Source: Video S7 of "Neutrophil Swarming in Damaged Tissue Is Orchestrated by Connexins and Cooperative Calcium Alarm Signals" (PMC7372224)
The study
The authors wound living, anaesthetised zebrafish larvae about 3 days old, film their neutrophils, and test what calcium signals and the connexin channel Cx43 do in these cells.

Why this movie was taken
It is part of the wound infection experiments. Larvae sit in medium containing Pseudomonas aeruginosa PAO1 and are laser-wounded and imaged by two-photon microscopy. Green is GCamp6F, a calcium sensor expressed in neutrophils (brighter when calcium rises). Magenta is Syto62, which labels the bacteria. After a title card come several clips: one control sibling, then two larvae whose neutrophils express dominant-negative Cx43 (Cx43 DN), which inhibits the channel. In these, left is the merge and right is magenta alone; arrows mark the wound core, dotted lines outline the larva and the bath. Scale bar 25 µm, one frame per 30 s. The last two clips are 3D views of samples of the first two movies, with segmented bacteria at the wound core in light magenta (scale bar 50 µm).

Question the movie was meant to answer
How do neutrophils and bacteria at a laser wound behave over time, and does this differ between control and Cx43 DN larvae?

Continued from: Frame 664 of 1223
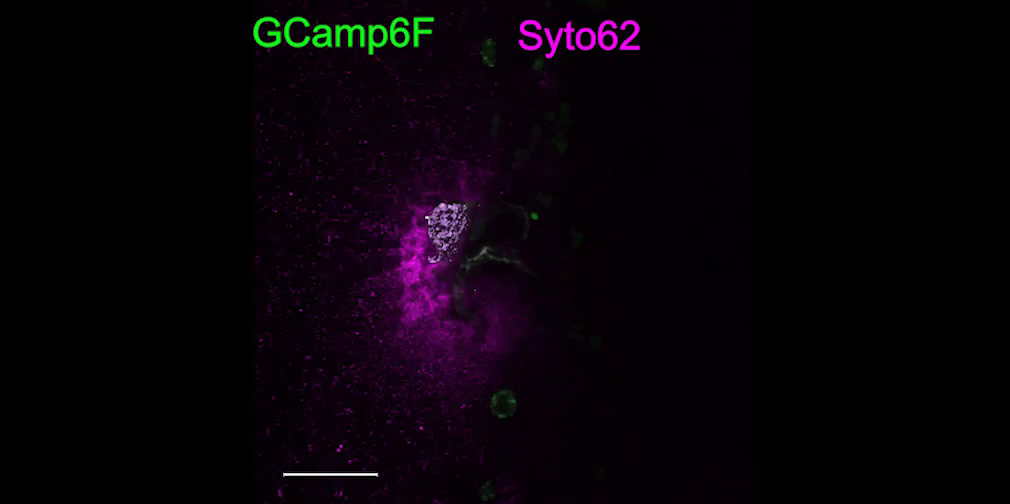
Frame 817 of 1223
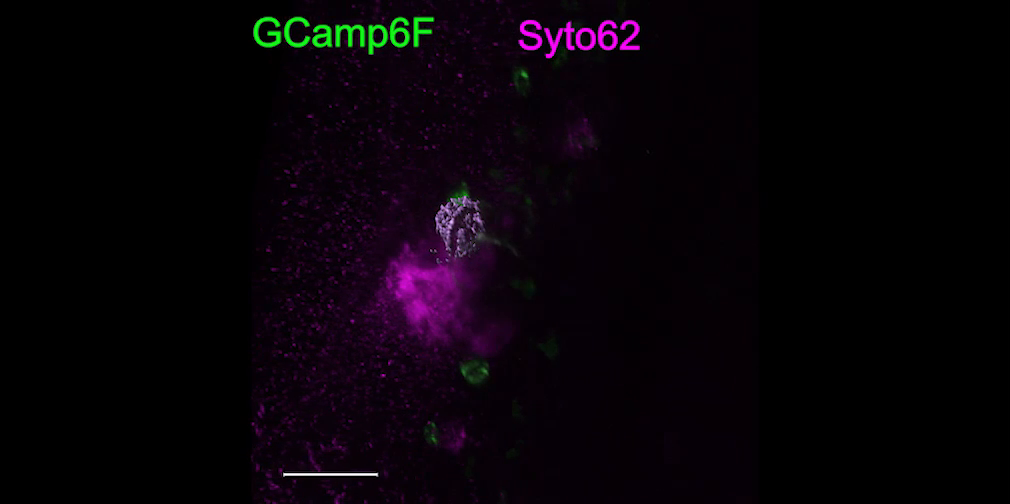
The control wound now has its first neutrophil at the bacterial deposit, but no swarm yet. Early in this interval, a cell with raised GCaMP6F appears against one end of the segmented core, tapering away from it, so it has probably just arrived and is sensing ATP, attractant or bacteria there. It touches the deposit without covering it, and the core stays about the same size, so bacterial killing is not shown.

Meanwhile the *P. aeruginosa* outside the core condenses into a compact, lobed mass against the margin, and the haze around it thins. This fits adhesion or trapping of one population while looser cells disperse. The hollow structure clears again apart from a patch at its edge, so the earlier haze was probably transient bacteria passing over or through it.

After that the same arrangement persists, and the slow shifts look like rotation of a paused volume, not cell movement. Seen from the changed angle, most neutrophils remain dim and scattered along the body.

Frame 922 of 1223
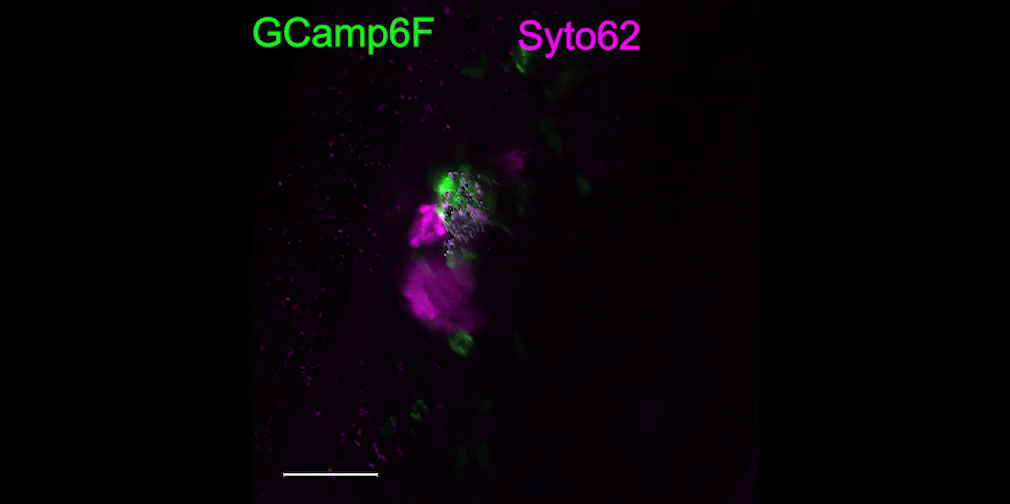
The control neutrophils now build their swarm and push into the bacterial deposit instead of only capping it. They gather first at the end of the core reached by the first arrival, while dim cells line the flank on that side, consistent with the one-sided stream seen earlier. Strong GCaMP6F then spreads among the segmented bacteria, which fits a calcium-active cluster recruiting more cells, although crowding adds signal. Matched to the earlier clocked view, this covers roughly 6 to 18 minutes, so it is the swarm's build-up and not its peak.

The once nearly solid deposit becomes scattered fragments, most clearly where neutrophils have entered. Engulfment or physical separation is likely, but many fragments remain, so killing is not shown. The larger *P. aeruginosa* mass outside becomes rounder and loses about two-fifths of its projected area while staying largely uncovered: the swarm is targeting the core rather than every nearby bacterium.

Bath bacteria thin before the swarm is dense, again pointing to dispersal rather than killing. A bright Syto62 clump appears abruptly beside the swarm at the end, too fast for growth. Similar clumps passing farther along the flank consist of rounded bodies far larger than single bacteria, so it may be drifting shed host cells.

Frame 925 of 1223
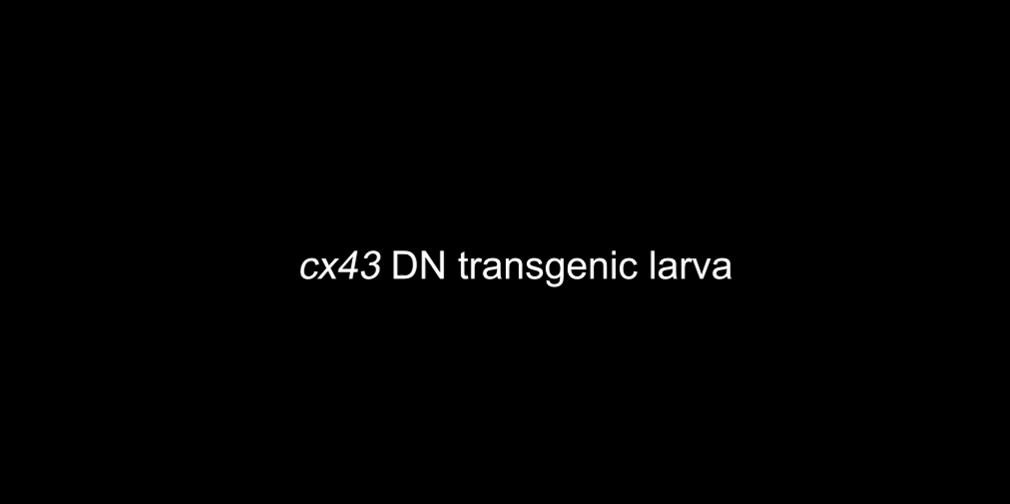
The control sequence ends with its neutrophils intermingled with the core bacteria, and only a title card for the Cx43 DN larva follows, so no new biology is visible yet. In the last control view, strong GCaMP6F fills mainly one end of the segmented deposit, yet the deposit is broken up toward the other end too. Fragmentation therefore may not depend entirely on neutrophil entry; dim neutrophils, bacterial detachment or a falling Syto62 signal could contribute.

The coming view should show whether Cx43 DN neutrophils enter the core or stay around it. If Cx43-dependent signalling helps neutrophils gather and disrupt the bacteria, this core should probably stay more continuous, with fewer cells inside. However, this larva's core Syto62 grew diffuse before neutrophils arrived in the earlier view, so loss or break-up of the deposit will implicate neutrophils only if it follows their entry.

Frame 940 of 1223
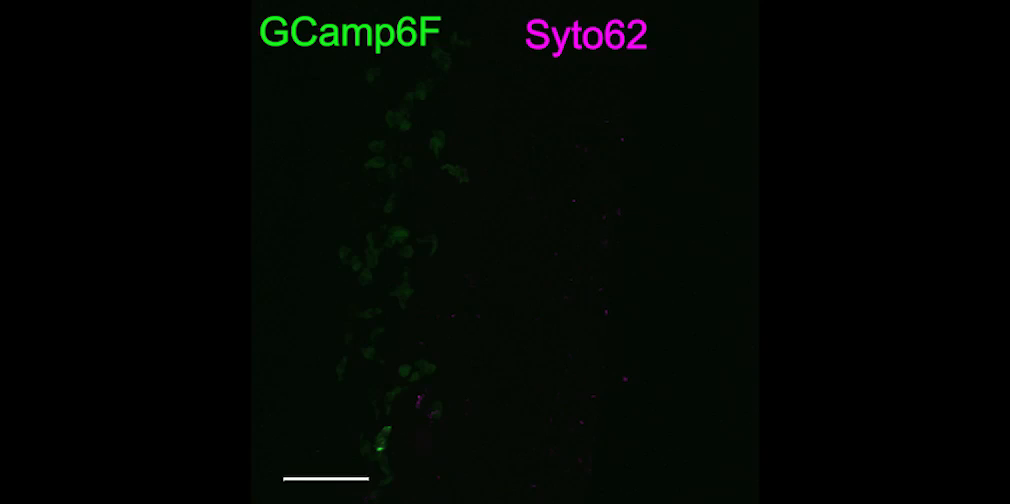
The Cx43 DN larva is back at its resting state before wounding: its neutrophils are quiet and its epithelium still appears intact. Roughly thirty cells lie in a loose band along the body with low GCaMP6F, a few of them elongated and sitting slightly toward the flank, which suggests ordinary patrolling. This matches the earlier view of the same larva and again shows no shortage of neutrophils compared with the control.

*P. aeruginosa* appears as sparse specks, many in a row beyond the band, with no cloud or segmented core deposit. The few specks projected nearer the band could lie on the skin above or below it, so they do not show invasion. The brighter body near one end of the band gives signal in both channels, as autofluorescent pigment would.

That row does not mark where neutrophils must go. The outline in the earlier view placed the larva's margin, and its wound, between the row and the band, so distance alone is a weak explanation for the late arrival seen there.

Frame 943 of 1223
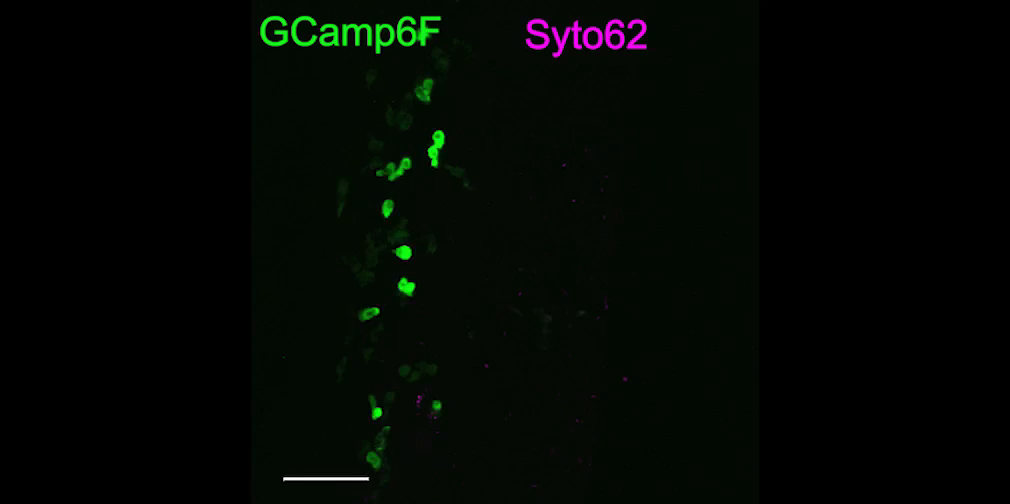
The Cx43 DN neutrophils have just raised the calcium alarm, and the same cells that were dim now shine in place, so this is a calcium rise and not the arrival of new cells. Faint patches nearer the flank, visible in both channels, are probably the first autofluorescent wound damage. The nearest bright responders lie roughly 35–70 µm from them, since the scale bars of the two views disagree about twofold, and responders are spread along more than 100 µm of the band.

Only a subset of cells has responded, and an elongated cell nearer the flank stays dim while cells behind it respond. In the earlier view of this larva the flare also began in a subset at 00:30 and reached most of the band, including that elongated cell, by 01:00, so this is probably the alarm's first moment. Differences in receptor level, depth or access to the ATP or pressure signal could set which cells go first. At least one branched neutrophil becomes compact as it brightens, consistent with calcium-driven contraction.

*P. aeruginosa* remains sparse, so bacterial accumulation is not triggering this alarm.

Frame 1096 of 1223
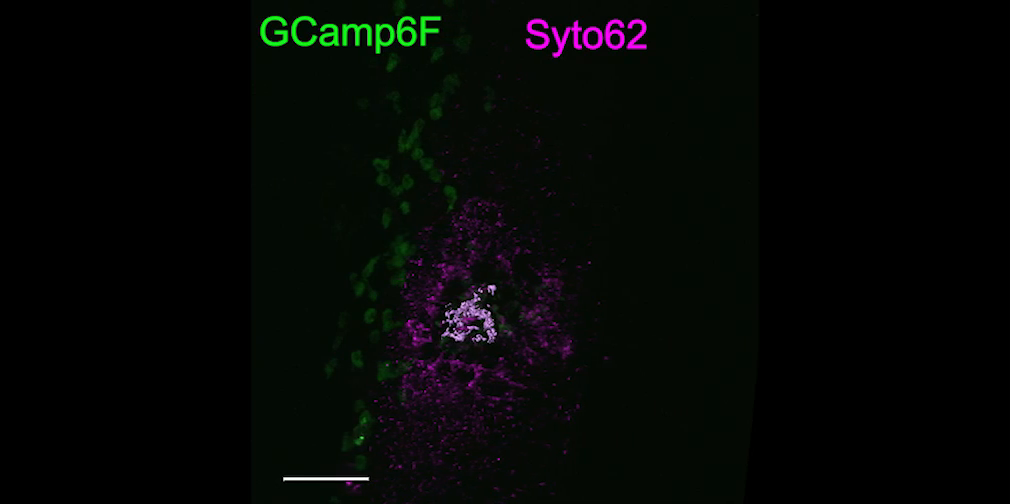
*P. aeruginosa* settles the wound while the Cx43 DN neutrophils fall quiet. Their calcium alarm first spreads to most of the band as a bubble-like void opens at the wound and collapses, then ends within a few volumes: GCaMP6F drops to a uniformly low level, as after a short ATP pulse, and the cells stay in their band. Bacteria then fill a core deposit and spread widely around it, all within about six minutes of the start, so recruitment by swimming is likelier than growth. They line branching tracks and leave round gaps, probably following cracks or cell borders around damaged cells. After that nothing changes except a slight rotation of the paused volume.

No neutrophil touches the deposit, whereas the control had one bright cell there at its comparable pause. The faint GCaMP-channel signal beside the core is probably damaged tissue. Bacteria overlap the band's edge without rousing its cells, though they may differ in depth. The nearest neutrophils are only a few cell lengths from the core, so distance alone does not explain why none has reached it.

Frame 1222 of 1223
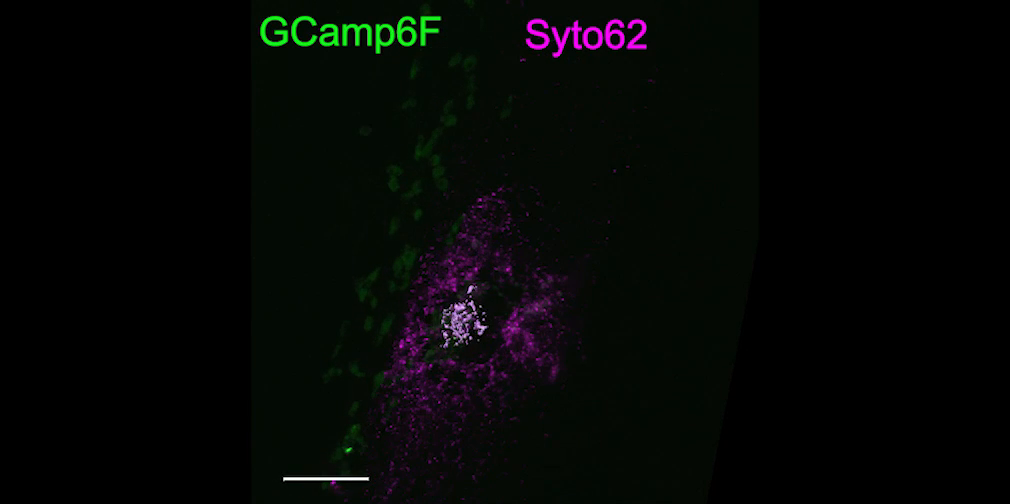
Even without a dense swarm, the core deposit in this Cx43 DN larva shrinks by roughly a quarter in projection and breaks into fragments, so my expectation that it would stay more continuous was wrong. Only a faint GCaMP-channel patch develops along its inner edge, possibly a few low-calcium neutrophils or damaged tissue, while most visible neutrophils remain dim in their band. Bacterial detachment, changing leaked material or falling Syto62 signal could therefore break up a core, which weakens fragmentation as evidence of neutrophil killing in the control.

Outside the core, *P. aeruginosa* persists and consolidates into a denser mass on the bath side, probably through adhesion and perhaps growth. The neutrophils' general dimming could reflect low calcium, bleaching or depth.

This 3D clip stops at roughly 18 minutes, before the late recruits that this larva showed from about 36 minutes in the earlier view, so it cannot show their effect on the bacteria. At the matching time the control had built a calcium-active swarm within its core and this larva had not. That supports a role for Cx43 in early clustering, but one larva per condition in 3D cannot establish a difference in bacterial clearance.

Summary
Broken tissue sends two signals. One is a brief calcium alarm in neutrophils, probably ATP-driven; the other is a leak that attracts motile *P. aeruginosa*. Neutrophils can then amplify recruitment into a swarm, a step thought to involve ATP release through Cx43.

In the control, neutrophils near the wound were calcium-bright at 0:30 and mostly dim by 1:00. Bacteria clouded the wound by 2:30 and filled the core. Few neutrophils had arrived by 9:00, but a calcium-bright cluster covered the core by 21:00, grew until about 40:00, then loosened and dimmed by 60:00 as core Syto62 broke into spots.

In the first Cx43 DN larva, neutrophils flared by 01:00 and quieted by 02:30. Bacteria massed in and beside the core by 10:00, and only a small, loose neutrophil group formed by 52:00–59:30. In the second, bacteria crowded the margin by 01:30 but had mostly left by 07:30; a smaller clump rebuilt and then vanished abruptly between 40:30 and 42:00, and a loose neutrophil ring surrounded the damage by 46:30. The 3D views, which cover only about the first 18 minutes, showed control neutrophils intermingled with core bacteria, but no such swarm in the Cx43 DN larva.

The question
Partly answered. In all three larvae bacteria arrived within minutes, before neutrophils gathered. Control neutrophils then built a dense, calcium-active swarm in the core (frames 154–232, 922), whereas Cx43 DN neutrophils gathered late and loosely (frames 424, 610–628). The study's companion movie of laser wounds in a sibling and a Cx43 DN larva shows the same contrast: a bright cluster against a dim, loose ring. This supports a role for Cx43 in clustering, though here with only one control and two Cx43 DN larvae.

The bacterial difference is unclear. Bacteria persisted in the first Cx43 DN larva but left the second; the control also kept a mass outside its core, and core deposits fragmented in both 3D samples. Syto62 does not distinguish live from dead bacteria, so killing is not shown.

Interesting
1. Early calcium alarm without normal neutrophil Cx43. Dim cells flared far along the band in Cx43 DN larvae (frames 313, 943) as in the control (frame 646), and in both genotypes of the companion movie, so tissue ATP may trigger the alarm while Cx43 serves later fluxes at the wound. I am confident of the flare, moderately of the cause. Test with apyrase or P2X inhibition and an extracellular ATP sensor, imaging faster.

2. Bacteria split into a transient cloud and a retained mass (frames 328, 661–817). At airway-cell scratch wounds, *P. aeruginosa* also swims in within minutes, guided by leaked amino acids, then largely disperses while some stay attached (PMC4816407). I am fairly sure of the two populations, less that this mechanism applies here. Test chemotaxis, flagellar and adhesion mutants, with inert beads to control for flow.

3. The core deposit fragments even without a dense swarm (frame 1222), and a whole clump can vanish within 90 seconds (second Cx43 DN larva, by 42:00), so detachment, changing leaked material or dye loss may contribute. I am moderately sure, because dim neutrophils could be missed. Test by wounding neutrophil-depleted larvae with constitutively fluorescent bacteria, adding a calcium-independent neutrophil marker in undepleted larvae, and counting viable bacteria.

